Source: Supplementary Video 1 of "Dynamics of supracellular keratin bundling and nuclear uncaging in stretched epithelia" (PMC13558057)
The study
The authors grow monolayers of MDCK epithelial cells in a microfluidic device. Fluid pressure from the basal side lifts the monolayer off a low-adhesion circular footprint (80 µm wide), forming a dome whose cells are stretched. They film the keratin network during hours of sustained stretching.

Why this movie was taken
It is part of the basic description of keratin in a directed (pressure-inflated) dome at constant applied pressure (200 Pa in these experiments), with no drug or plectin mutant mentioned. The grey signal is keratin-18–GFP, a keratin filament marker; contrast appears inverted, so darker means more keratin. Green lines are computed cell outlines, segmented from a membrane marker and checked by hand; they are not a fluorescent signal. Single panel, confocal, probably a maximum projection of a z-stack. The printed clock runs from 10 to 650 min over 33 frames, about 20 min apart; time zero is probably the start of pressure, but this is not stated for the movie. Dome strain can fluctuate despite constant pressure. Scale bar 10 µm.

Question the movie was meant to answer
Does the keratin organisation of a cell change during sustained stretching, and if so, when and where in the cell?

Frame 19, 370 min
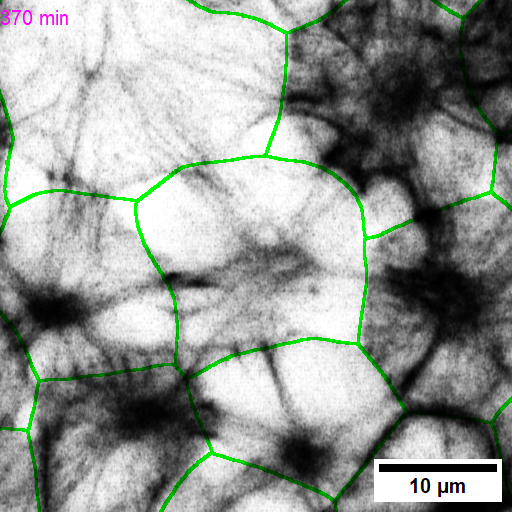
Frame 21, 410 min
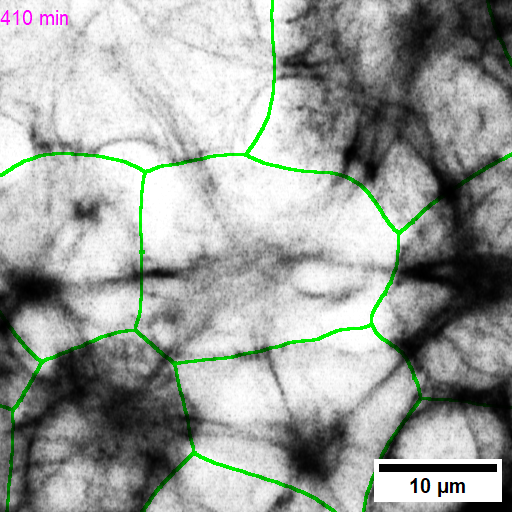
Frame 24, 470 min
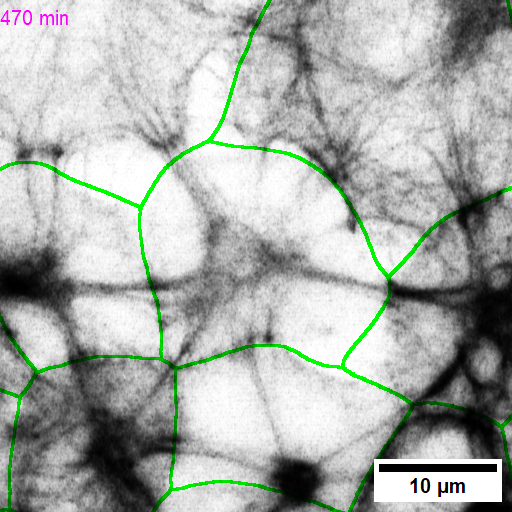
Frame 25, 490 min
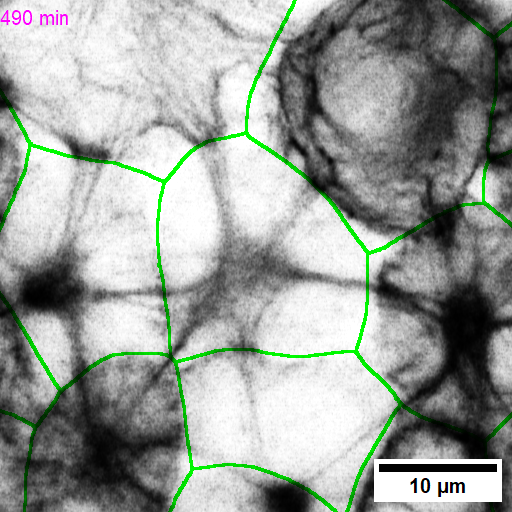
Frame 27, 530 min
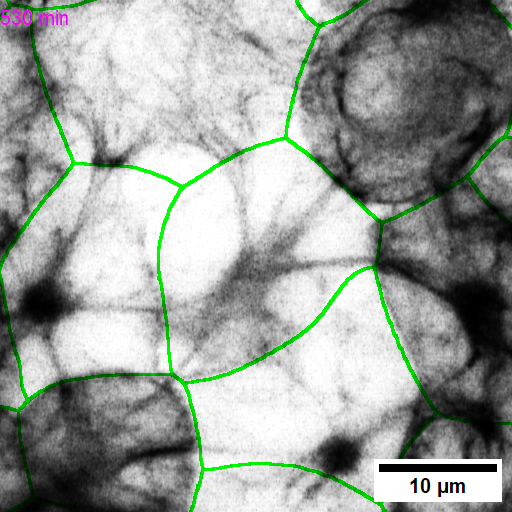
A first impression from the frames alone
A straight keratin chain links three cells hub to hub and starts before the central cell lengthens. Seen: a faint strand at 370 min becomes a thin arc at 390 min and a nearly straight line by 410 min, matching strands or hub arms on both borders. It persists through 490 min while the central cell lengthens and then shortens. Established: keratin filaments can be coupled between cells by desmosomes. Inference: keratin may organise over several cell lengths into a supracellular cable whose path is set by hub positions and not by single-cell shape. It stayed straight while the hubs moved closer, so it either shortens actively or takes up slack.

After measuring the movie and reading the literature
Keratin bundles line up across three stretched cells
In one stretched cell sheet, keratin bundles of three neighbouring cells meet at their shared borders and for about an hour form a nearly straight chain between cell centres, which is the matched-bundle network that the paper itself reports.

What cannot be tested comes first: there is one dome, one three-cell chain, no depth data, no cutting and no drug. Tension, desmosomal coupling and cause are therefore untested.

MDCK cells held in an inflated dome slowly change their keratin from a rim at the border to a star, a central knot with thick arms. The first reader saw a straight chain from the left neighbour's knot through the central cell to the right neighbour's knot. It is real: from 410 to 470 min, in 4 of 4 frames, the line through the hubs and border crossings is only 0.3-0.5% longer than the direct distance. Alignment is general in this field. At 370-490 min, 11 of 14 distinct borders have keratin profiles on their two sides that match better than the 95th percentile of shifted profiles; at 10-150 min only 2 of 16 do. The early result argues against blur. The mean match falls later, to 0.13 with 11 of 21 borders above the percentile at 510-650 min.

Two parts of the claim fail. The chain does not clearly lead the cell's lengthening: the horizontal-to-vertical spread climbs from 0.82 to 1.09 between 330 and 370 min together with the strand's contrast, and peaks across the borders do not yet match at 370-390 min. Nor did the chain stay straight while the hubs approached. It straightened as they moved apart (30.4 to 34.9 um, 390 to 410 min; 32.7 to 37.4 um in the wider crop of Video 4) and bent after they closed to 33.1 um at 490 min, reaching a 140 degree angle at the right border by 550 min. Nothing here shows active shortening.

I first read this as a passive tether set by hub distance (rho -0.67, 12 serially correlated frames). Further tests weaken that. At 430 and 530 min the hubs are equally far apart (34.6 and 34.3 um), yet the ratio is 1.004 and 1.034. Change against change is not significant (p 0.10), with opposite signs in 6 of 11 steps, and a second chain gives rho 0.14 (n=8, one tracing failure). Local rearrangement and cell shape may matter as much; the cause stays open.

The central idea is the paper's own. It states that each bundle is mirrored in the neighbour and that a supracellular percolated network emerges, and Supplementary Fig. 1 draws knot-to-knot bundles crossing borders. Supplementary Fig. 2 concerns only the threshold. The main figures were not available. Earlier work in MDCK sheets describes wavy keratin bundles becoming stretched within a supracellular keratin-desmosome network. Nothing new is established.

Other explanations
Passive tether set by hub distance, about 20%. For: rho -0.67 over 12 frames and the two large steps (390-410, 470-490). Against: at nearly equal hub distance the ratio was 1.004 (34.6 um, 430 min) and 1.034 (34.3 um, 530 min); change against change gives rho -0.52, p 0.10, with opposite signs in only 6 of 11 steps; a second, two-cell chain gave rho 0.14, n=8, although one frame of it is a tracing failure.
Active shortening, about 5%. Against: no shortening with kept straightness in the one chain. No test of contractility.
Path set by hub positions and not by cell shape, about 10% as stated. Against: straightness follows cell elongation at least as well; cannot be separated with one chain.
Chance overlap, or strands at different heights in a projection, about 5%. Against: 11 of 14 borders above null. No z data, so not excluded for a single strand.
Blur or overlay residue, about 3%. Against: the same measurement gives 2 of 16 and r -0.01 early. At the closer offset of +/-0.78 um the early value was 0.064, slightly above the null maximum 0.030, so a little blur exists there.
Dome-wide strain change: the paper reports fluctuating strain; hub distance did not follow central-cell area (rho 0.08).

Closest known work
PMC13558057 (source, opened): same dome, same mirrored bundles and supracellular network; what differs is only a time trace of one chain's straightness. PMC11525174 (passages read): in suspended MDCK monolayers wavy keratin bundles become stretched along the deformation, in a supracellular keratin-desmosome network; fast uniaxial stretch, not hours of star bundling. PMC13377027 (passages read): zebrafish keratins form a supracellular tissue-scale network through desmosomes; other tissue. PMC7010626 (opening only): keratin-desmosome scaffold, background. Left as new: nothing established.

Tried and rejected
Two segmentations leaked at dark outlines; replaced by a check, checked by overlay. Automatic hubs in a check were partly wrong; redone with per-frame boxes, and the parallel-path null of a check is not used (regions differ in keratin density). The passive-tether reading as main explanation: lowered after a check. The per-border-frame counts of a check repeat borders, so distinct borders are counted in a check. Second chain (lower-left to lower hub): path failed in one of 8 frames (ratio 1.55 at 370 min), so only weak evidence.

